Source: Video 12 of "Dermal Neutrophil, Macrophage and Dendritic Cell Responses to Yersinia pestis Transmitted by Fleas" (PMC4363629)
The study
The authors let rat fleas (Xenopsylla cheopis) feed on the ears of anaesthetised mice and film immune cells in the living skin by confocal microscopy. They compare uninfected fleas with fleas whose foregut is blocked by plague bacteria (Y. pestis KIM6+, lacking the virulence plasmid, expressing mCherry).

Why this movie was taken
It is the condition in which blocked fleas bit but no bacteria were detected at the bite; companion movies show no fleas, an uninfected flea, and bites with bacteria. Five blocked fleas were placed on the ear of a CD11c-YFP mouse for 50 min. Yellow: YFP+ cells, called dendritic cells by the authors, though other mononuclear phagocytes can also express YFP. Blue: Sytox Blue, staining nuclei of damaged cells to locate bites, shown only at the start. Red: channel for bacteria; in similar movies the authors attribute red background to hair and follicles. Single panel; Z stacks every 2 min for 4 h, 20x objective, starting about 15 min after feeding. No scale bar in the frames shown.

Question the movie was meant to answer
How do YFP+ cells in the skin behave over 4 h around blocked flea bites without detected bacteria, and does any movement have a direction relative to the bite?

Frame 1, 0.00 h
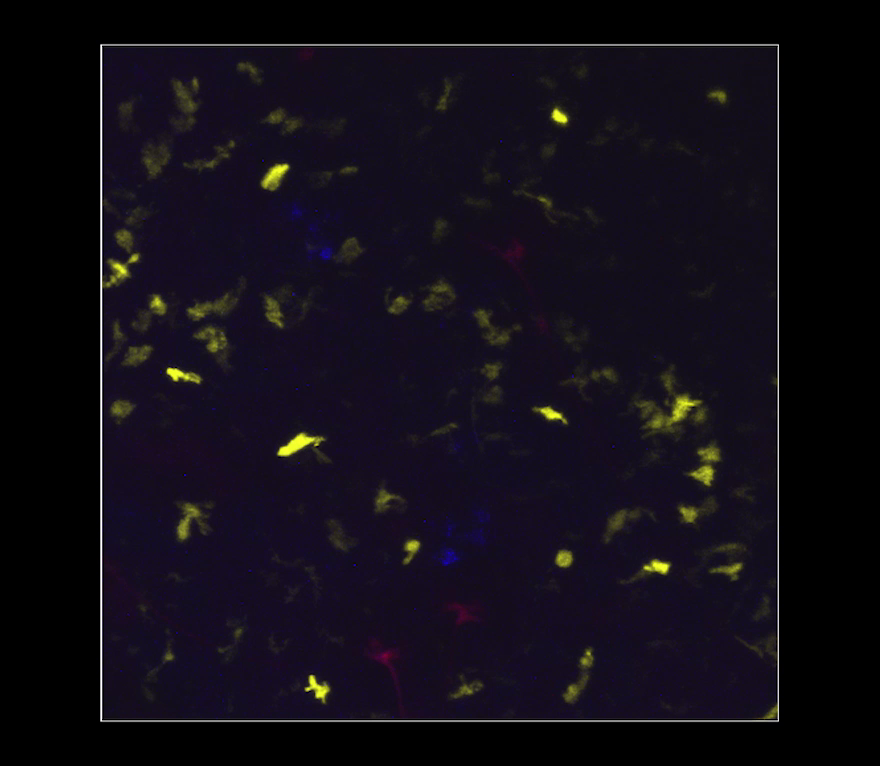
The skin's resident mononuclear phagocytes are spread through the ear as a sentinel network. The CD11c promoter marks them with YFP: mostly dendritic cells by the authors' account, though some macrophages may be included. In skin generally, such cells extend and retract processes to sample tissue, and many dermal ones crawl; damage or microbial signals can redirect them, and activated dendritic cells may leave through lymphatics. A flea bite adds a puncture and saliva, and a blocked flea can also regurgitate Y. pestis. Since no bacteria were detected here, the movie asks whether wounding and flea material alone draw these cells in.

About 15 min after feeding, membrane-compromised cells have taken up Sytox in two small, separate clusters, suggesting two probing sites with limited damage. YFP+ cells have not gathered tightly around either; a few lie nearby, but denser groups sit well away, so that patchiness probably predates the bites. Their shapes are mixed: branched cells, compact elongated ones that may be migrating, and one nearly round cell. Brightness varies too, through differing reporter expression or depth. The few signals in the bacterial channel are branched or trailing, fitting hair and follicle background. One frame cannot show motility or direction, so this is the baseline.

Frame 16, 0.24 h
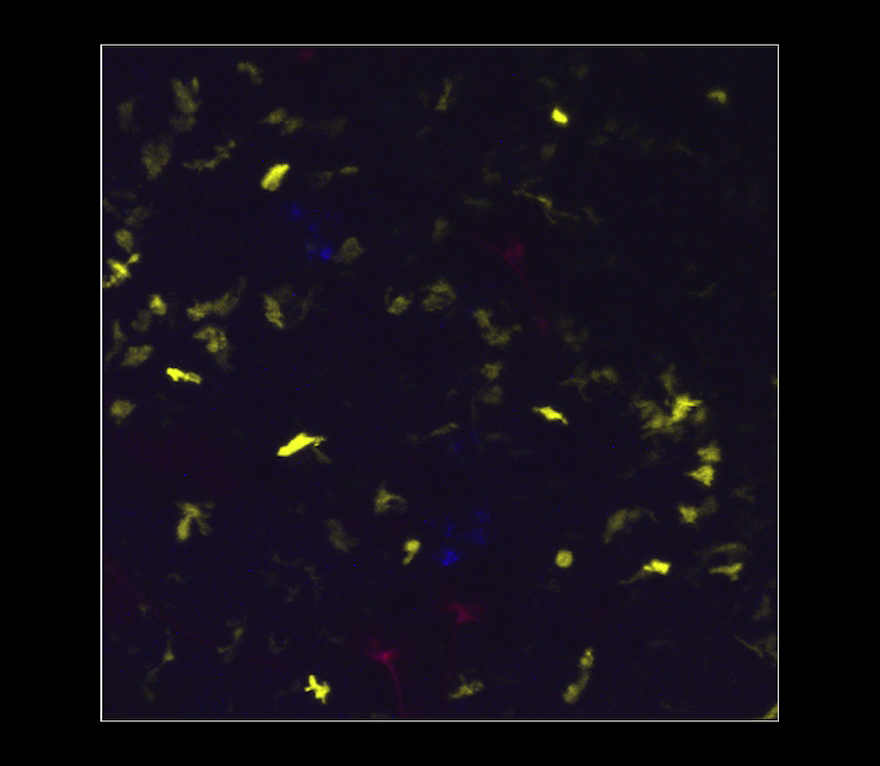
The YFP+ cells show no measurable response over this interval: none has moved toward or away from either Sytox-marked bite, and no new cell has appeared. Every fine branch keeps the same outline, as do the elongated cells I suggested might be migrating and the round cell. The Sytox clusters and the follicle-like background are unchanged too, so there is no sign of spreading damage or of bacteria.

Epidermal Langerhans cells can hold their dendrites almost still, but dermal dendritic cells in resting ear skin of the same reporter mouse were found to crawl continuously [PMC2583051], so stillness of every cell at once is not expected of living dermis. Because Sytox is displayed only at the start, this is probably the opening image held on screen to mark the bites, and the labelled 0.24 h may not be real elapsed time. I would therefore not read it as evidence that the cells are immobile or ignore the bites; the baseline stands, and motility remains untested.

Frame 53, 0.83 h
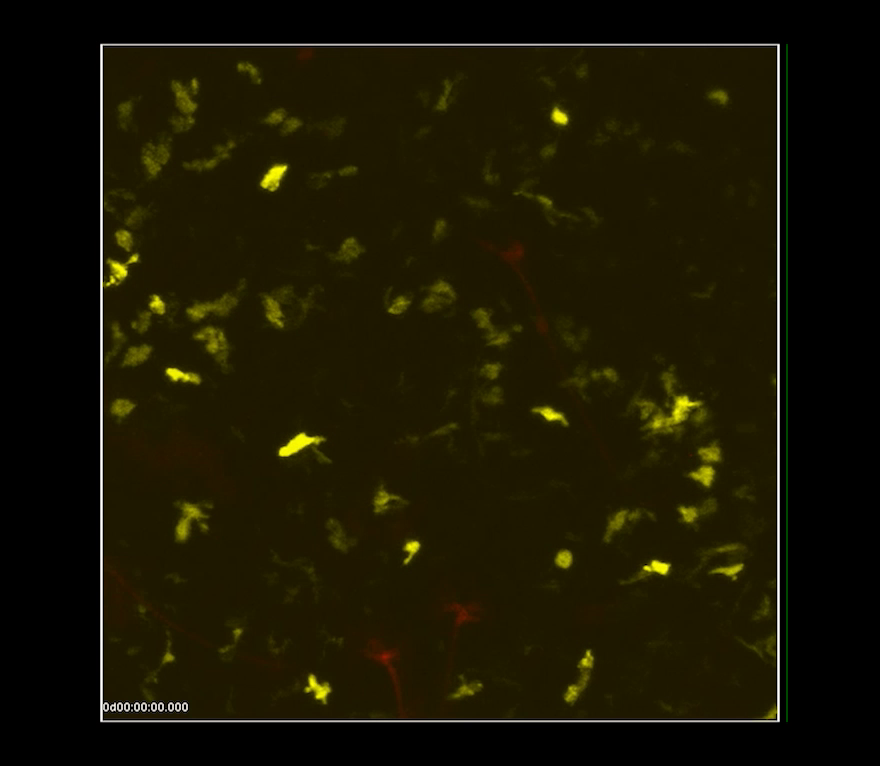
The YFP+ network is still at its starting state: the movie's own clock reads zero, so the tracked response, about 15 min after feeding, begins here. This supports my suspicion that the earlier views were a held Sytox reference image, and 0.83 h is not elapsed time. The Sytox signal has gone because that channel is no longer displayed, so its absence says nothing about repair or clearance of damaged cells.

Nearly every YFP+ cell keeps its place, and none has gathered at either bite. Small outline differences do appear: the cell beside the upper bite now shows a faint extension toward the former Sytox cluster, and some dim neighbours look reshaped. These may be processes probing during a short gap between the two acquisitions, but a different depth range or contrast could produce the same effect, so I would not call it attraction. The stronger bacterial-channel signal keeps its follicle-like shapes, consistent with display scaling rather than bacterial growth.

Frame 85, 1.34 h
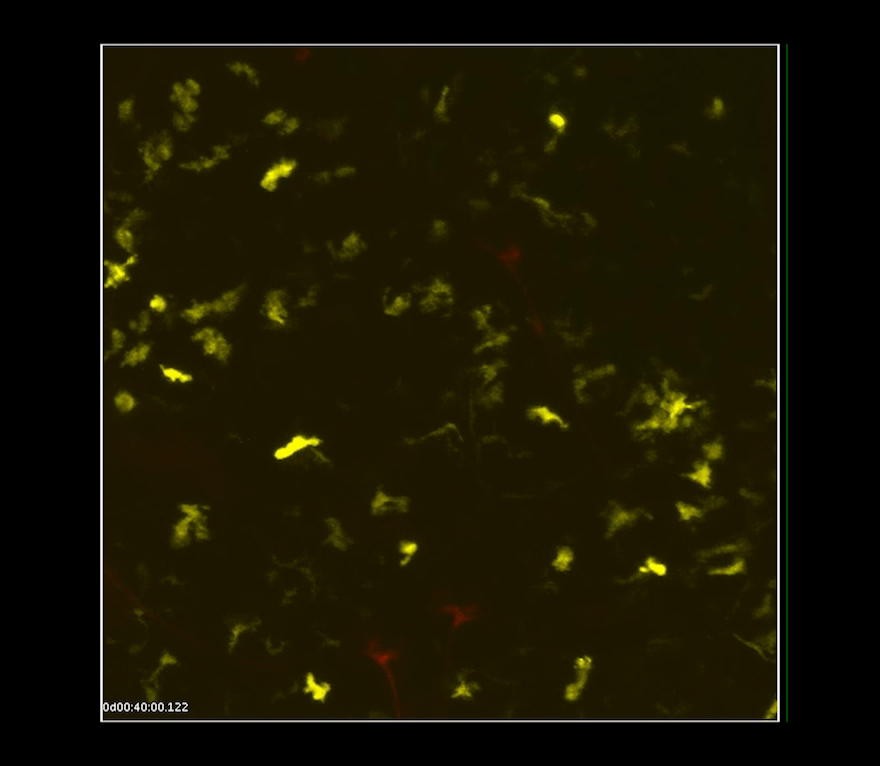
The YFP+ cells are alive and remodelling in place rather than travelling: over 40 min on the movie's clock, nearly every cell can be matched to its starting position, and no new cluster has formed anywhere, including at the bites. The small shift many cells share also appears in the hair-follicle background, so it is tissue drift, not crawling.

Change is mostly at cell edges. The formerly round cell has become irregular, a compact bright cell has lengthened, and another, at the field's edge, has rounded up. Actin-driven extension and retraction of processes probably underlies this, letting cells sample nearby matrix without moving their bodies, though rotation or small depth changes could alter some outlines. These changes share no obvious direction.

My earlier suggestion that the compact elongated cells were migrating now looks weak, since they have stayed put. About 55 min after feeding, bite damage and flea material have therefore produced no visible recruitment, though a slower response remains possible.

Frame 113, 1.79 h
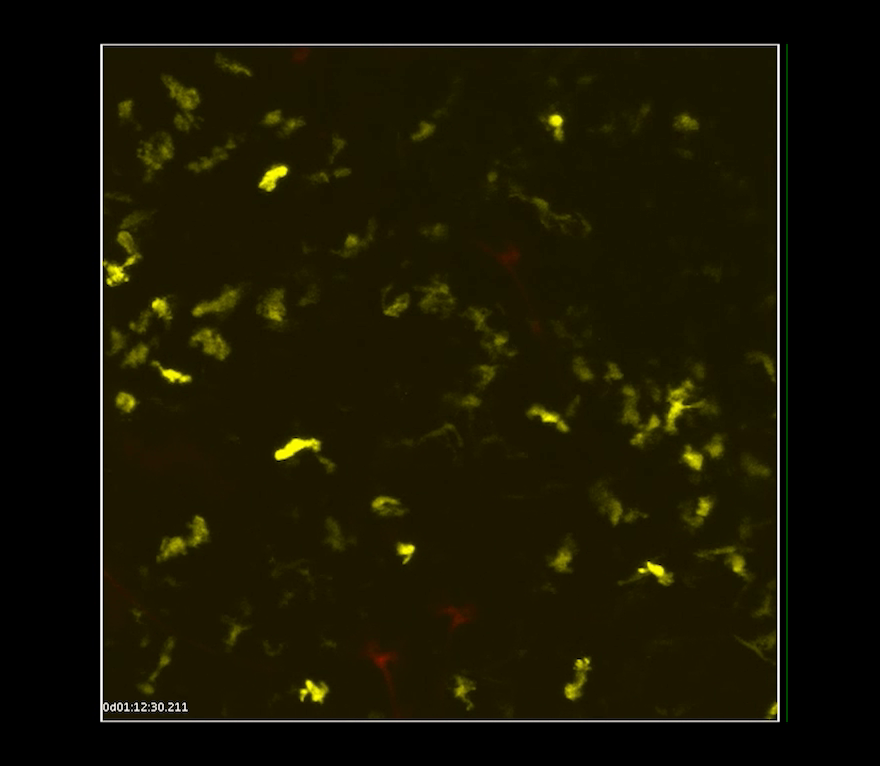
A minority of YFP+ cells are now crawling, so my picture of a network that only remodels in place was too static. Over 32 min on the movie's clock, two dim cells near the upper edge shift by about a body length or more, while another cell has drawn into a compact body with a faint tail behind it, as in amoeboid movement. Follicle background has barely shifted, so tissue drift cannot explain this. One of the two upper cells ends about a body length closer to the upper bite, but it is still several body lengths away and a single cell is no trend.

The large star-shaped group is loosening: a small piece moves steadily outward to lie beside a neighbour, and gaps open around the bright branched core. The group was therefore probably several overlapping cells, although retracting processes or changes in depth could contribute. Elsewhere, a spread profile has resolved into two bodies, more likely neighbours separating than division.

The brightest elongated cells still hold their places. Dermal dendritic cells crawl in resting skin too [PMC2583051], so with no group at either bite about 90 min after feeding, local patrolling explains most of this; one cell's approach to the upper bite is worth following.

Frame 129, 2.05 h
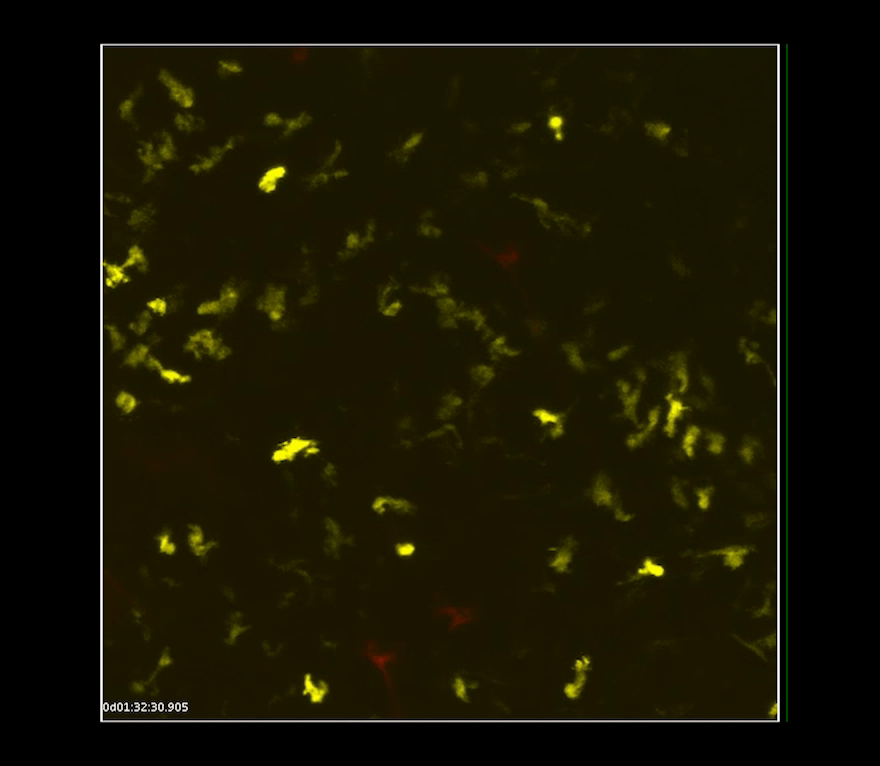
A few YFP+ cells keep crawling, but most of the activity over these 20 min is still reshaping in place. Two dim cells near the upper edge each advance about one body length along fairly steady paths while the follicle background stays put, and one of them continues its approach to the upper bite. If a body is 15-20 µm long, that is roughly 1 µm/min, a slow interstitial crawl.

In the star-shaped group, the bright core gradually withdraws its side branch and becomes a narrow upright cell, and a compact neighbour lengthens alongside it. Two broad profiles elsewhere each resolve into separate bodies, again more likely neighbours parting than division. The small bright cell beside the lower bite pulls in its short tail and rounds up, whereas one near the group spreads a long process sideways. Local shifts between actin protrusion and actomyosin contraction probably drive these opposite changes. The largest bright cell, between the bites, loses its smooth outline in the second half of the interval and becomes knobby without moving.

Nearly 110 min after feeding no cluster has formed at either bite. Local surveillance still explains most of the movement, with one cell steadily nearing the upper bite.

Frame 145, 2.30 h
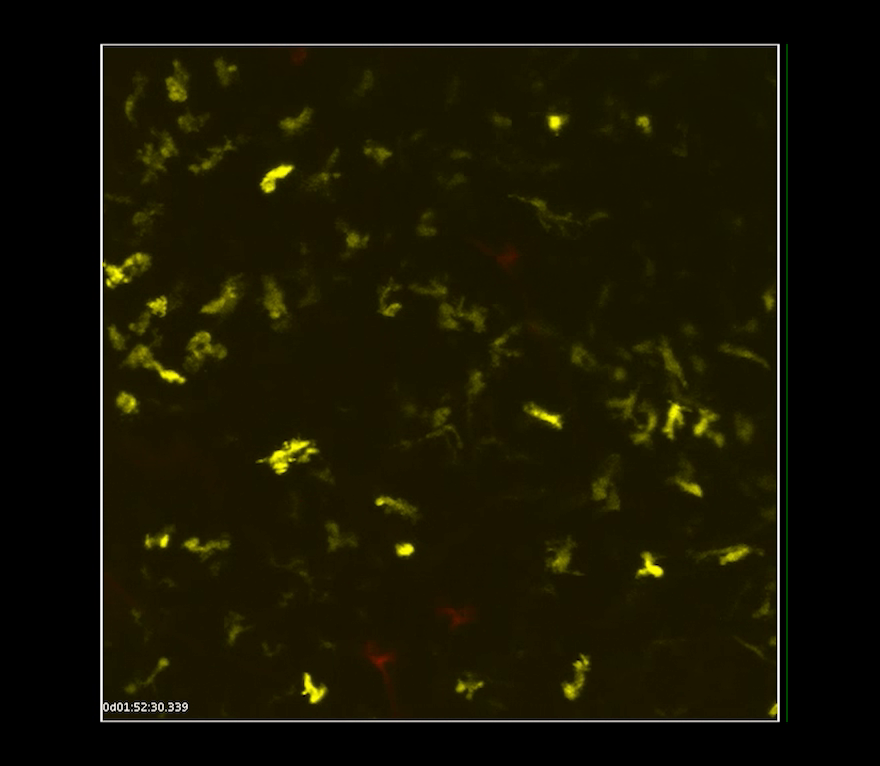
The YFP+ cells are still changing shape far more than they travel, and over these 20 min several become elongated without leaving their sites. Beside the star-shaped group, a bright hooked cell first keeps its bend, then pushes out one end and draws in its lower lobe to become a straight rod. This probably reflects one dominant actin-rich front with contraction behind it, though the cell could instead be rotating or following a matrix fibre.

Below the group, two bodies become joined by an arch and then form one slanted cell. A single bent cell partly out of view would explain this without fusion, so separate bodies in my last note may not always have been parting neighbours.

The largest bright cell does something different: its outline breaks into rounded knobs and a short spike, with small pieces that look almost separate, while the whole stays in place. Blebbing of an injured cell is likely, although ruffled or branching processes could look similar. A two-lobed cell near the upper edge pulls in its lower lobe. The dim cell crawling from the upper edge gains about another body length toward the upper bite against fixed follicle background. Just over 2 h after feeding it is still a single traveller, and neither bite has a cluster.

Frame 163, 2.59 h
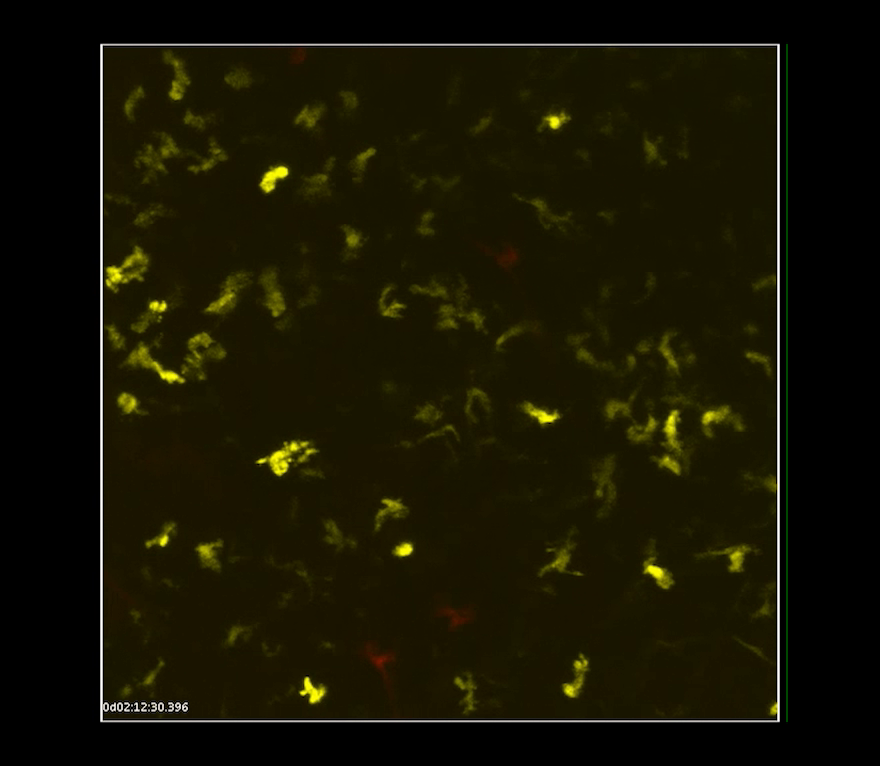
A slanted YFP+ cell below the star-shaped group is now clearly crawling. Over 20 min it advances steadily by about a body length, a little over the 1 µm/min I estimated before, until it lies against the upright bright cell. It travels as a unit, which supports my reading of it as one bent cell rather than two fused ones. The meeting could be real contact or overlap at different depths, and since this group sits away from the bites, the approach is not bite-directed recruitment.

Near the upper edge, a compact rounded cell shifts, dims and spreads out, perhaps also changing depth. Others remodel in place: the two-lobed cell beside the upright one arches outward, a long cell gathers its body into a downward lobe while keeping its thin process, and the straight rod sprouts small projections. The largest bright cell stays knobby and fixed, with a rounded lump at one end.

Nearly 2.5 h after feeding neither bite has a cluster, but the surroundings of the upper one are filling slightly: a thin dim cell next to it broadens, and the dim crawler from the upper edge turns down toward it. Two cells could do this by chance, so local surveillance still covers the rest.

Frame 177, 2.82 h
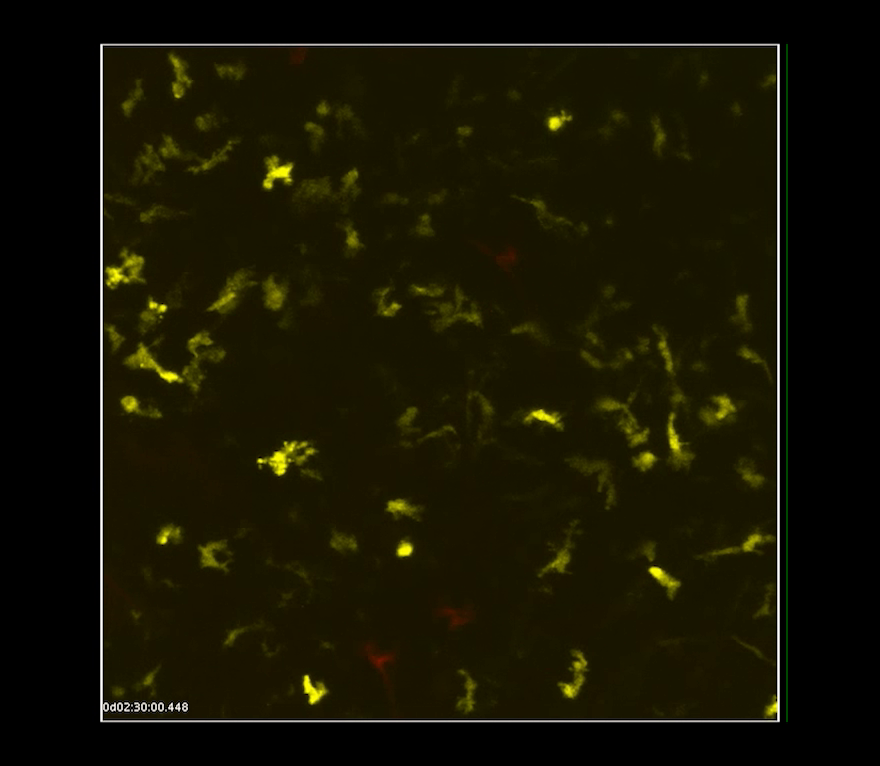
The slanted YFP+ cell did not stay with its upright neighbour: over 17.5 min it swings level, stretches sideways, then pulls in its rear and rounds up beside it with a gap between them. Any contact was therefore brief, as expected of patrolling cells. The order suggests protrusion at one end followed by actomyosin contraction of the other, though depth changes could exaggerate the rounding.

Near the field's edge, another cell shows a different phase of crawling: its body moves outward while its long process stays behind with its tip nearly fixed, probably still adhering to matrix. Two dim cells enter or move inward from the same edge, on differing paths. The compact round cell beside the lower bite stays put.

At the upper bite the first sign of gathering appears. The dim crawler from the upper edge comes a further body length closer, the broadened dim cell spreads into a wide patch near the former Sytox site, and dim cells draw in from the other side, while the bright cell next to them changes from a smooth rod to a many-lobed body. YFP+ cells cover about twice the area around this bite that they did at the start. About 2 h 45 min after feeding this is still a loose scatter, so attraction to damage or flea material is only one reading; chance meetings are another.

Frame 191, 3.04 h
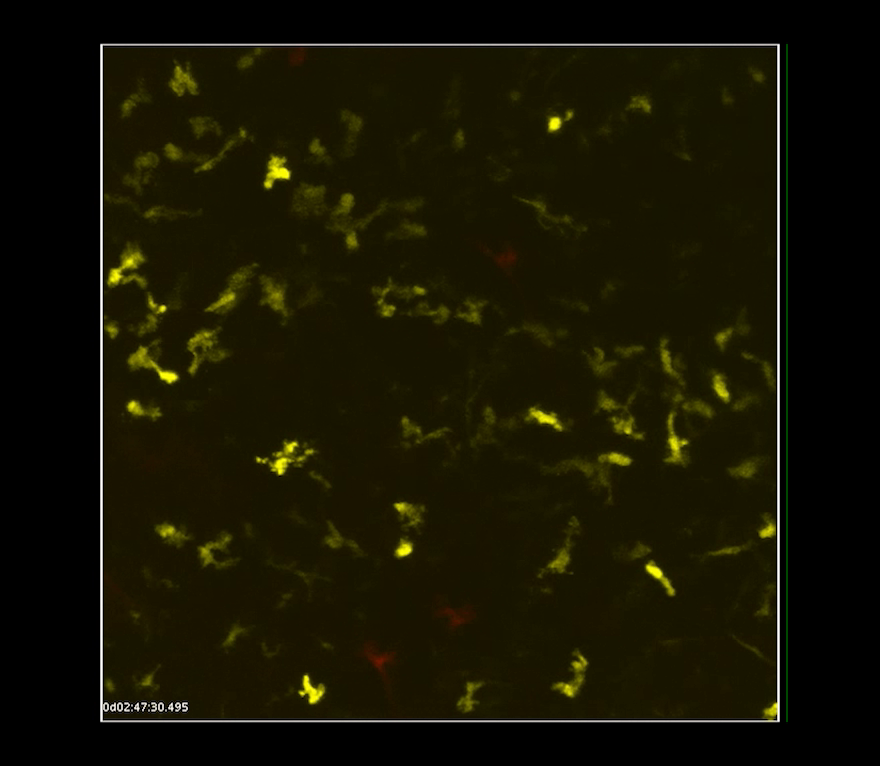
YFP+ cells are now gathering at the upper bite. Over 17.5 min, the dim cell that had crawled from near the upper edge reaches the cell that has lain beside the bite from the start, dim cells from the opposite side stretch in to meet them, and their outlines join into a chain along the edge of the former Sytox site. YFP+ cover close to the bite doubles, from about 3% to 7%. Cells visibly crawl in, so brightening of reporter already there cannot explain it alone; damage or flea material may be the attractant, though the movie reports none.

Around the loosened group, cells part instead. The cell that had rounded up beside its upright neighbour stretches sideways and crawls about a body length away, ending beside or over a dim branched cell. The upright cell stays anchored and sprouts a short side branch near its base. At the field's edge, a clear gap now separates the outward-moving body from the long process, so my trailing-process reading is uncertain.

The large knobby cell between the bites separates into several bright pieces and loses about a quarter of its bright area. Break-up of a dying cell is likely, though thinning of links below detection could contribute. About 3 h after feeding the lower bite has no group.

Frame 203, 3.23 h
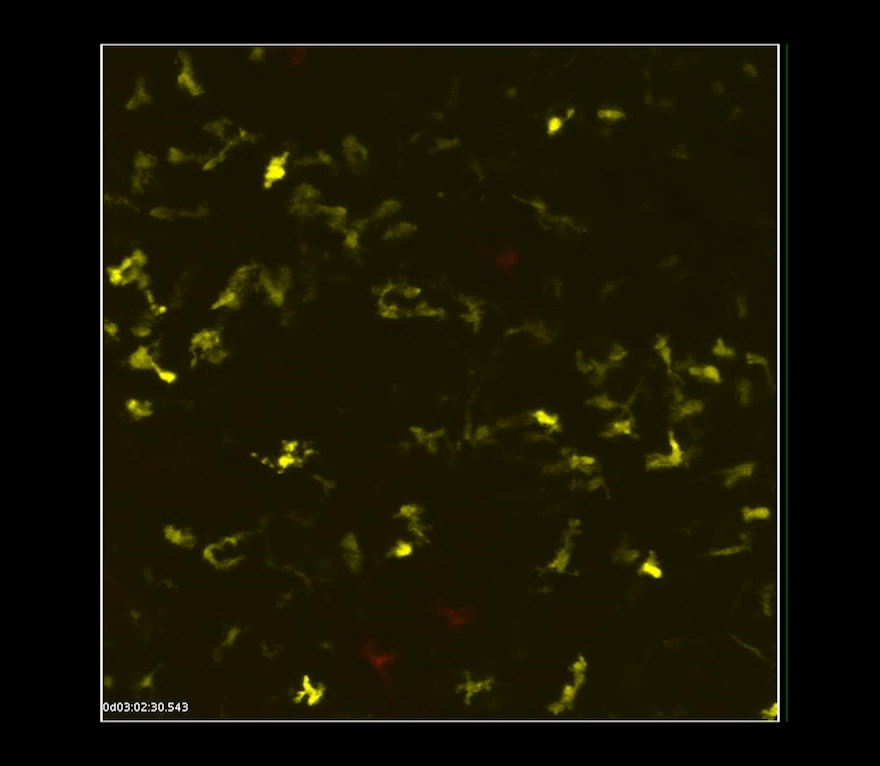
The group of YFP+ cells at the upper bite grows: over 15 min the dim cells there spread and merge in outline into a band beside and over part of the former Sytox site, and close cover doubles again, to about 13%. Two more dim cells lie just outside it. The lower bite has no such group.

Elsewhere, cells keep switching between stretching and contracting, and the upright cell gives the clearest example. Its base spreads into a broad sideways foot while its upper shaft shortens, leaving an L shape. Cell content is probably flowing into a new actin-rich front as the old extension contracts, perhaps before the cell turns. The bright rod below it draws in its tail and becomes compact without travelling. The cell that left the upright one keeps crawling in the same direction onto the dim branched cell, fading as it goes, so it may be flattening or changing depth.

At the field's edge, the outward-moving body now stretches back inward while the nearby strand stays put, so the strand is more likely a separate cell than a trailing process. The large broken-up cell shrinks to a small body with a string of fixed bright puncta and loses about a third of its remaining bright area, which favours death by fragmentation over process extension. This is about 3 h 15 min after feeding.

